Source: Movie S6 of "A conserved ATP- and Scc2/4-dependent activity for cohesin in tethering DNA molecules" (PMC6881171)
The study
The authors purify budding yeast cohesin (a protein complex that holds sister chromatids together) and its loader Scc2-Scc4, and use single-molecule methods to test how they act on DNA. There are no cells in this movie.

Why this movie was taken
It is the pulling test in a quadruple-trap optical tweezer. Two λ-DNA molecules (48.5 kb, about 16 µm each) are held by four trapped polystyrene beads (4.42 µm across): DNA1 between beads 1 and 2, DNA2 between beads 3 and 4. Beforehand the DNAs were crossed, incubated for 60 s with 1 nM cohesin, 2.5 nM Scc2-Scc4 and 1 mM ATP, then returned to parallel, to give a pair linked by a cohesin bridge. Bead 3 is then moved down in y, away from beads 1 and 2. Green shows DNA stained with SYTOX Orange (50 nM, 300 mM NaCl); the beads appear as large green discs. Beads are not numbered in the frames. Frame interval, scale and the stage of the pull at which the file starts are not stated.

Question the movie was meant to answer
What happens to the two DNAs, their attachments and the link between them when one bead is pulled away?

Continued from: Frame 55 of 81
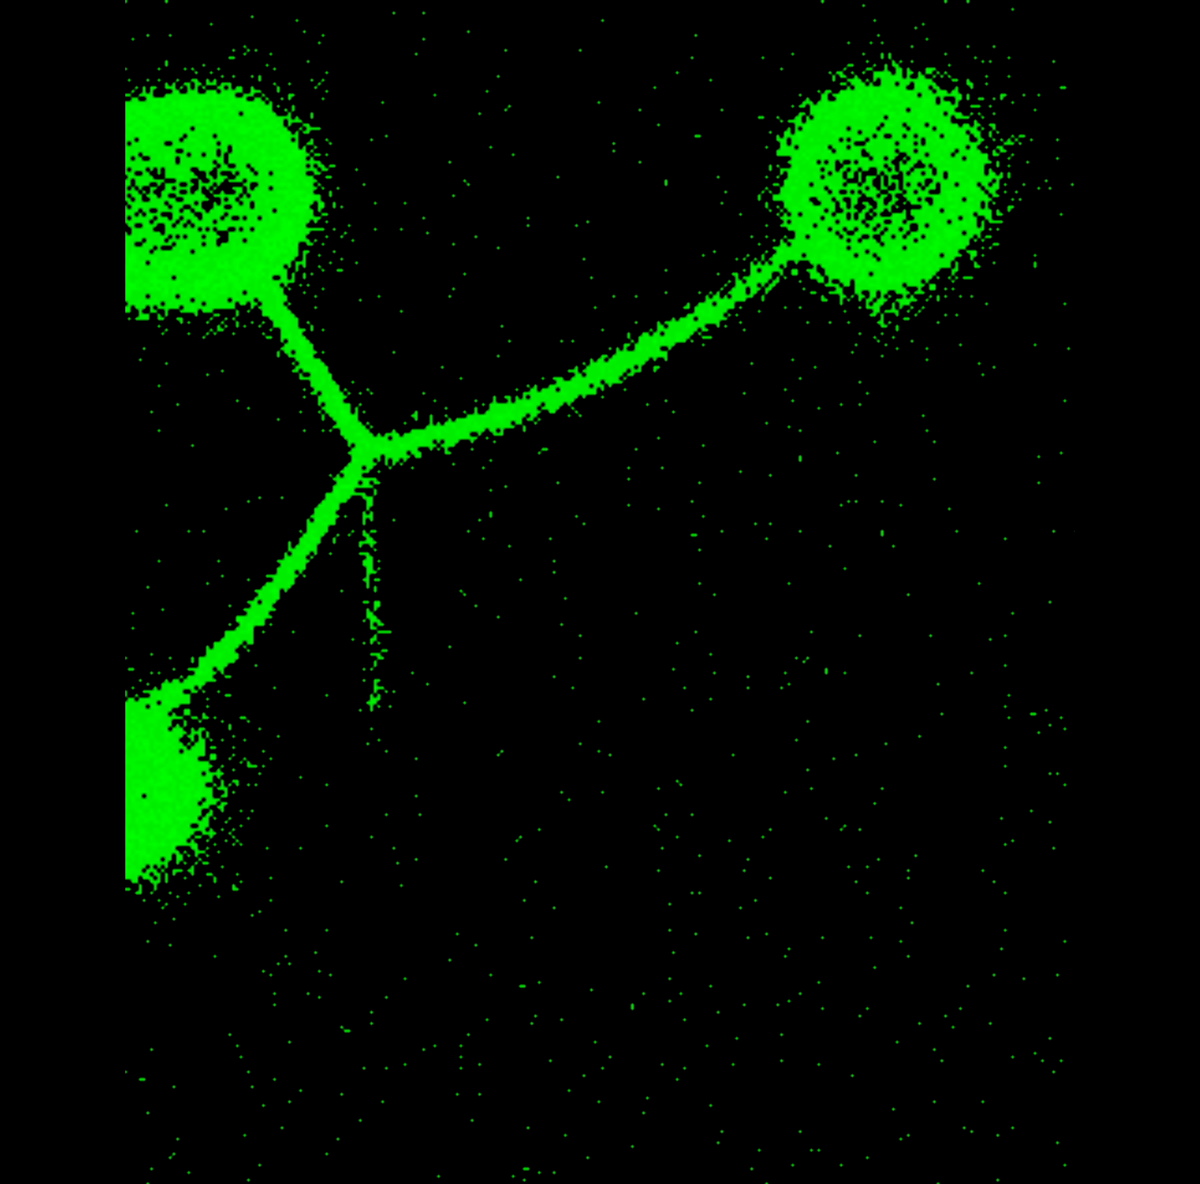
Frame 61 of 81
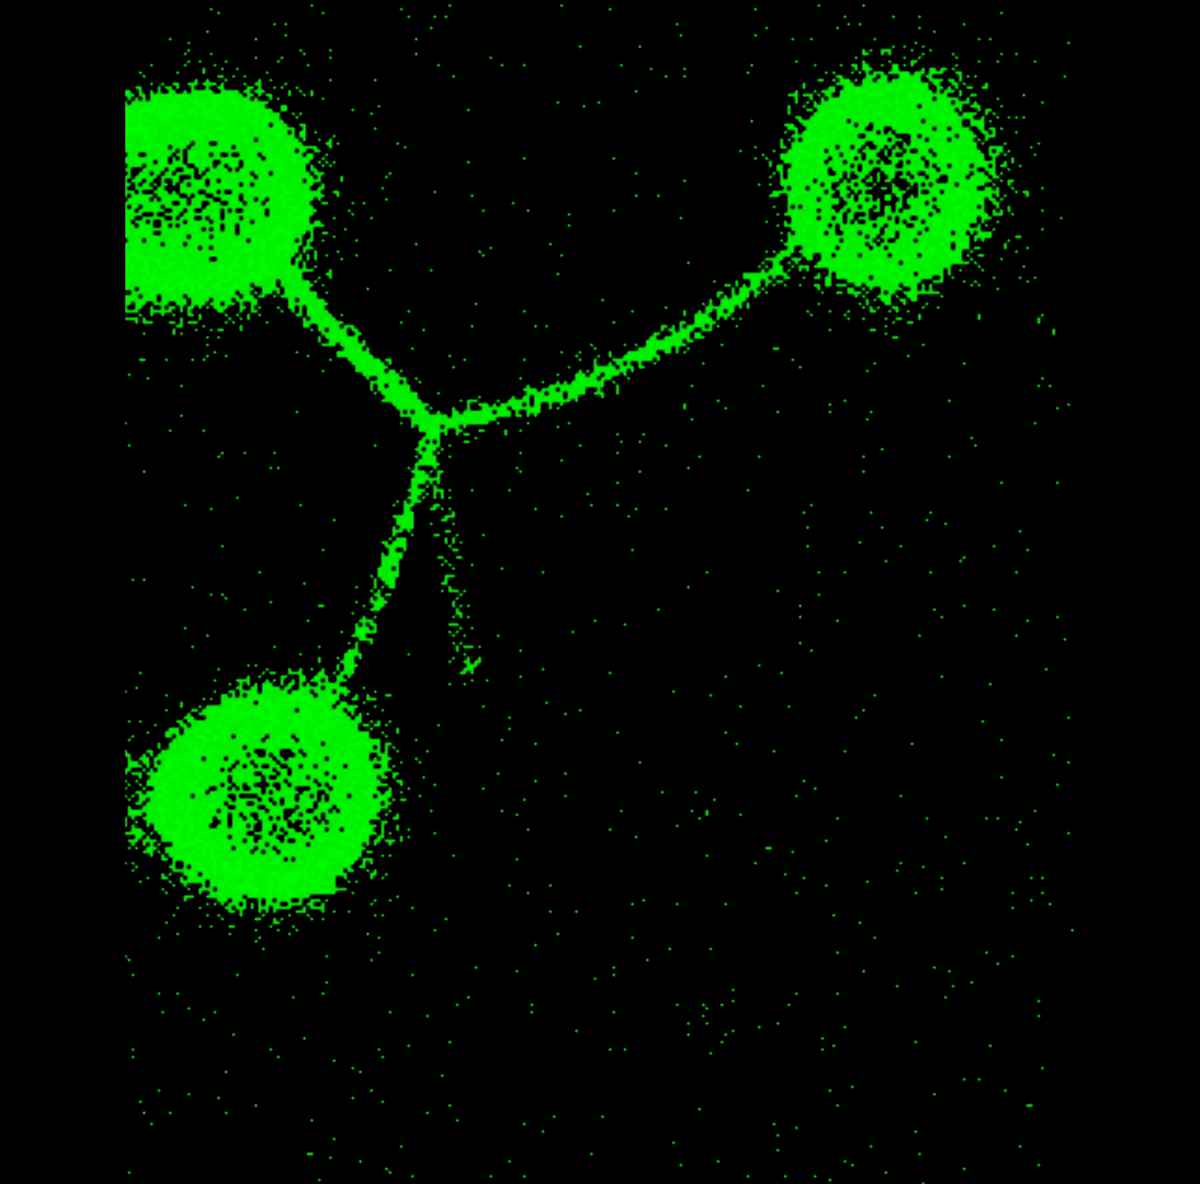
The pull has been reversed, so DNA1 recoils and the still-intact link slides partly back with it. At first DNA2's bead and the junction barely move. The attached arm loses its sharp bend near the bead but keeps a gentle bow, so bead motion explained only part of that curve; flow probably explains the rest. The bead then swings about 3.5 µm back to the right. The junction follows by roughly 1.5 µm and rises about 0.5 µm, as expected when less force holds DNA1 down.

DNA2's attached arm loses about 0.6 to 0.9 µm of span and becomes patchy, while DNA1's right arm loses about 1.5 µm and dims. Both fit lower tension and more thermal wobble. DNA1's left arm, already straight, gains about 0.5 µm. An arm of fixed DNA length should not lengthen as tension falls, so some DNA1 has probably passed back into it through the link; returning slack explains the net loss of combined span.

DNA2's free arm stays near 5 µm, again showing no slip. Its tip now leans ahead of the junction rather than trailing it, probably because of local flow or movement during the scan. All three visible attachments hold; a tight tangle remains possible.

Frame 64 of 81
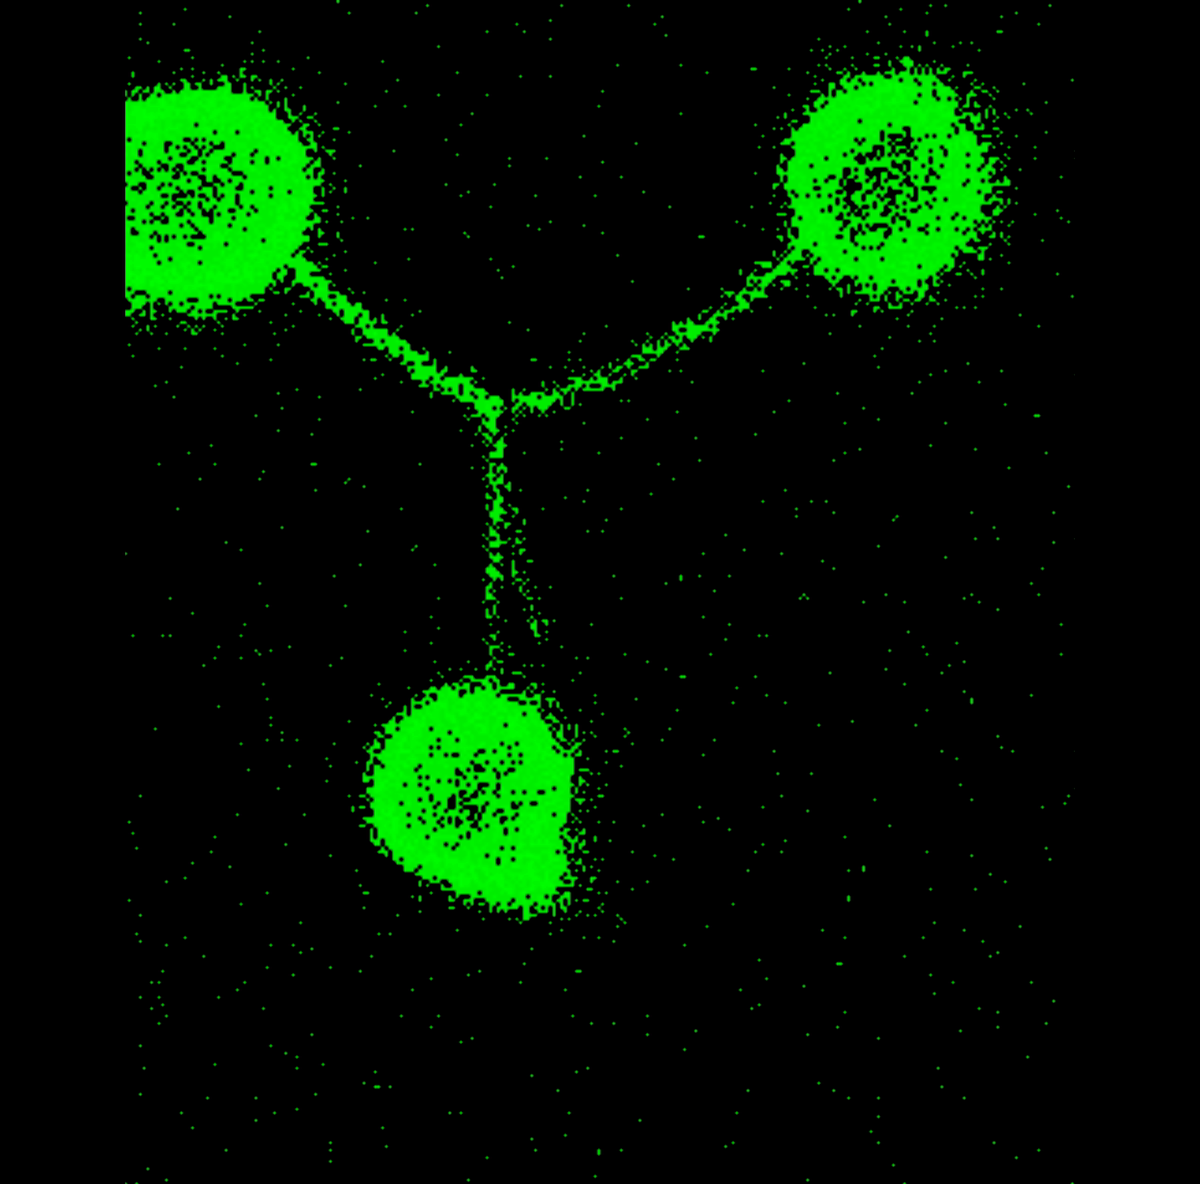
DNA1 recoils further as the pull relaxes, and the link probably keeps sliding back along it instead of staying where it was towed. DNA2's bead moves about 4.3 µm farther right, its slanted outline suggesting it is still moving, and the junction follows by about 1.3 µm while rising 0.4 µm. DNA1's right arm loses about 1.2 µm of span. Its left arm gains about 0.7 µm, although it also dims. As in the previous step, an arm that lengthens as tension falls has probably received DNA1 through the link, with returning slack explaining the remaining loss of span.

DNA2's attached arm changes span little but becomes fainter, fitting more thermal wobble. Its free arm stays near 5 µm, with no clear slip. The small gap beside the junction is probably undersampled, wobbling DNA: a severed right arm would not stay drawn toward the link. All three visible attachments hold; a tangle remains possible.

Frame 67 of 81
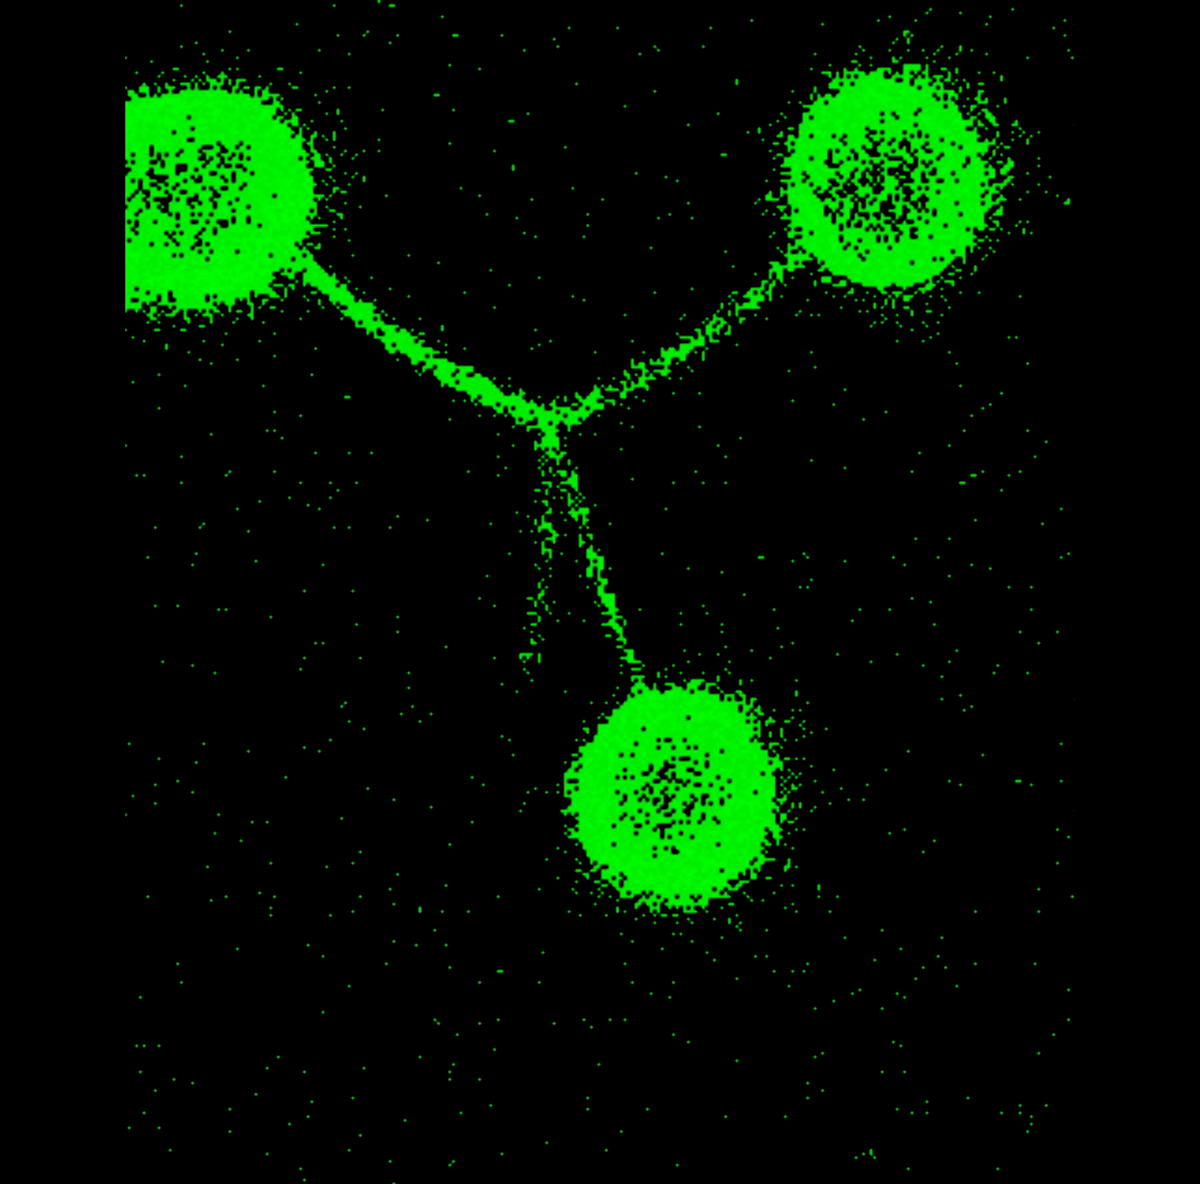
The link slides back along DNA1, now towed toward its right-hand bead, and still releases neither DNA. DNA2's bead moves about 4 µm farther right and is round again, so it has probably slowed or stopped. The junction follows by roughly 1.3 µm to about mid-span. DNA1's left arm gains about 1.1 µm and stays bright, while its right arm loses about 1 µm. Their combined span hardly changes, so transfer of DNA1 through the link explains this step better than returning slack, supporting the back-sliding I called probable last time. The junction also sinks about 0.3 µm, as expected when a link on a roughly fixed length of DNA nears the middle.

Movement both ways, following the bead, suggests passive sliding rather than directed motor activity. DNA2's attached arm keeps its 5.8 µm span. Its free arm stays near 5 µm and again trails on the other side, with no clear slip. All three visible attachments hold; a mobile tangle is not excluded.

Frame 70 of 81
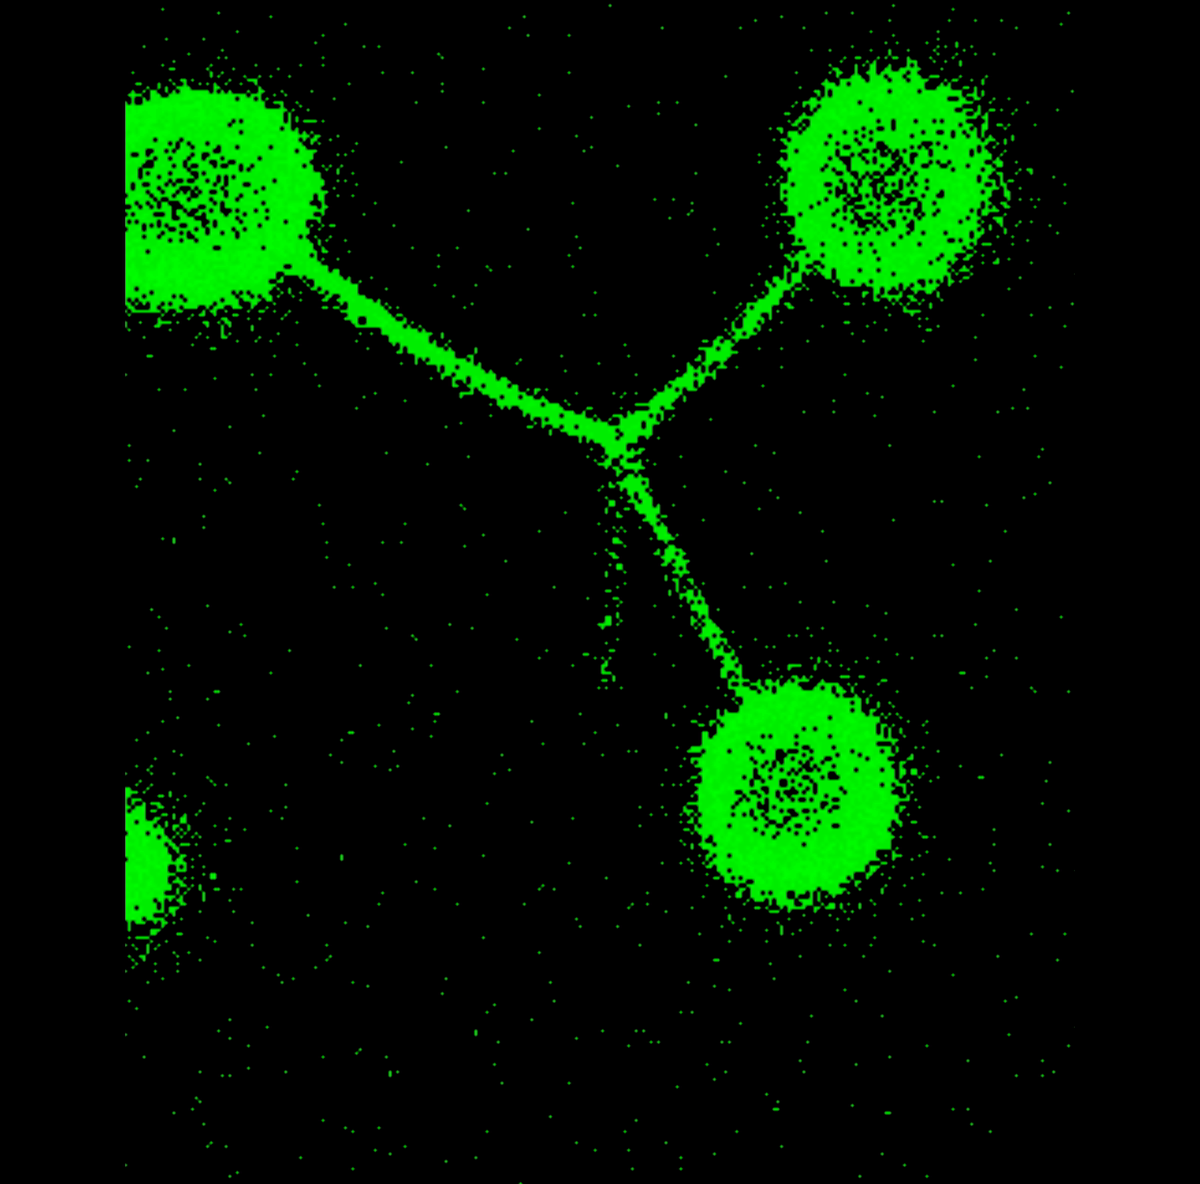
The link keeps sliding along DNA1 toward its right-hand bead, and DNA2 tows it there without being released. DNA2's bead moves about 2.5 µm farther right, and the junction follows by roughly 1.5 µm, sinking about 0.4 µm. DNA1's left arm gains about 1.5 µm of span. Its right arm loses about 0.9 µm, yet becomes straighter and brighter, whereas a link fixed on DNA1 should leave that arm slacker. Passage of DNA1 through the link therefore remains the best explanation, now repeated in the opposite direction; the 0.6 µm rise in combined span shows that slack is being drawn out as well.

The junction angles suggest that the left arm now pulls harder than the right, the reverse of what I inferred during the leftward tow. Friction that always opposes sliding would do this, supporting passive movement.

DNA2's attached arm keeps its span but looks more continuous, probably under slightly more tension, while its free arm stays near 5 µm. The lower left bead re-enters view with no DNA attached, consistent with DNA2's lost end. The other three attachments hold; a mobile tangle remains possible.

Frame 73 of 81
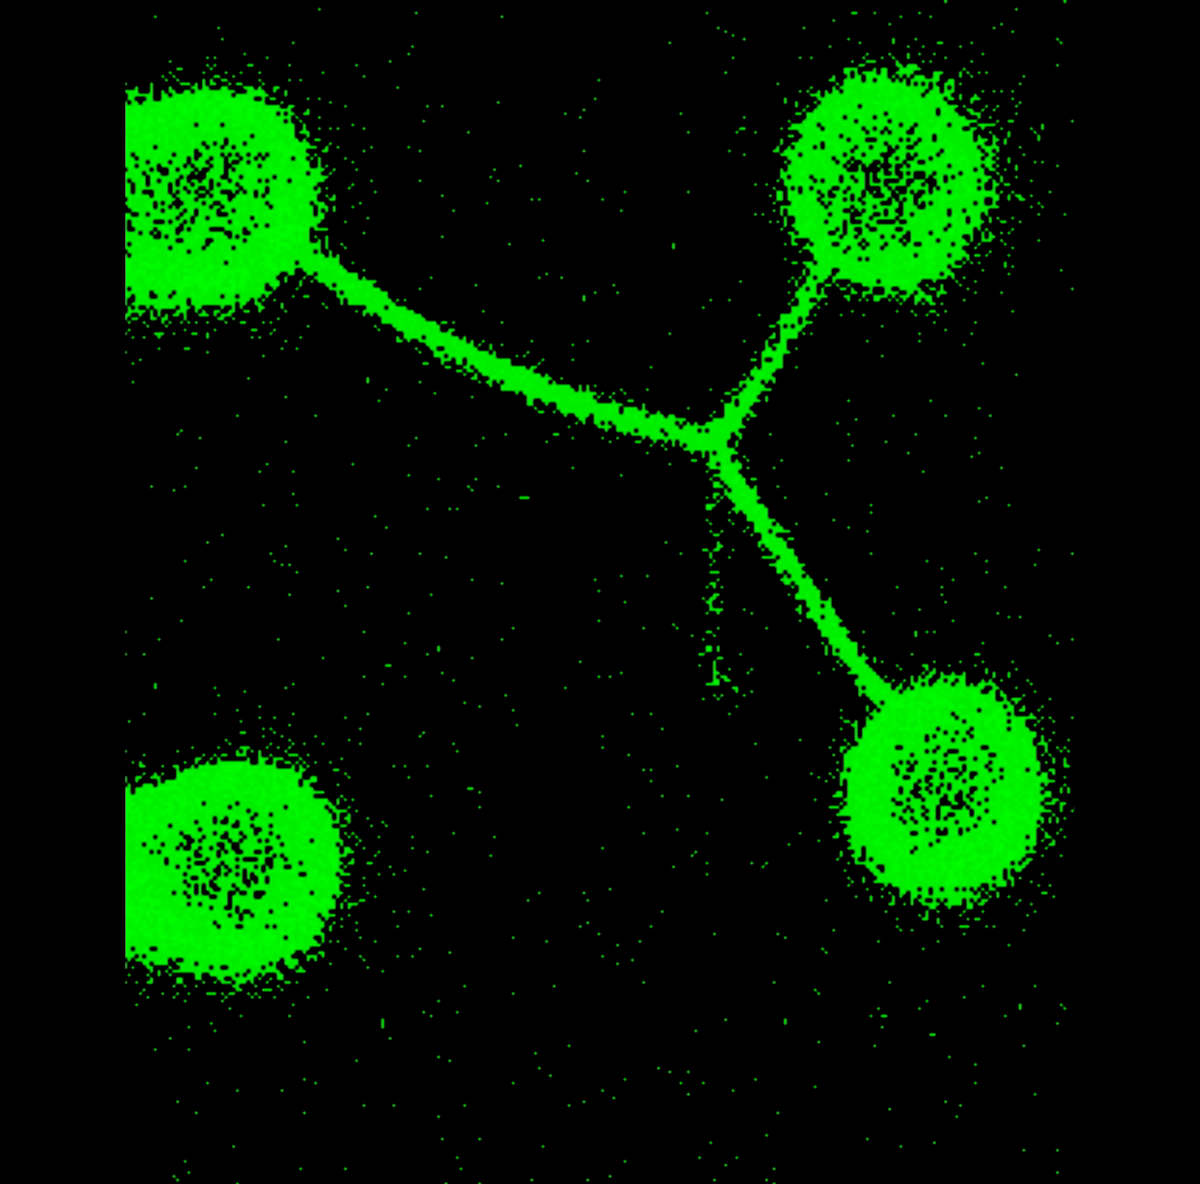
The link is towed farther along DNA1 toward its right-hand bead, under somewhat higher tension, and still releases neither DNA. DNA2's bead moves about 3 µm right and the junction follows by about 2 µm. DNA1's left arm gains roughly 1.8 µm of span while its right arm loses about 1.3 µm but stays straight. The left arm now spans about two and a half times what it did, already straight, at the end of the leftward tow, which is hard to explain by slack alone and strengthens the case for DNA1 passing through the link.

DNA1's combined span also grows by about 0.6 µm, and DNA2's attached arm gains about 0.4 µm and becomes brighter and continuous, so tension is probably drawing out slack in both. DNA2's free arm stays near 5 µm, showing no slip there. The left arm's persistent downward bow probably reflects flow.

The lower left bead moves in step, bare of DNA. The other three attachments hold; a mobile tangle remains possible.

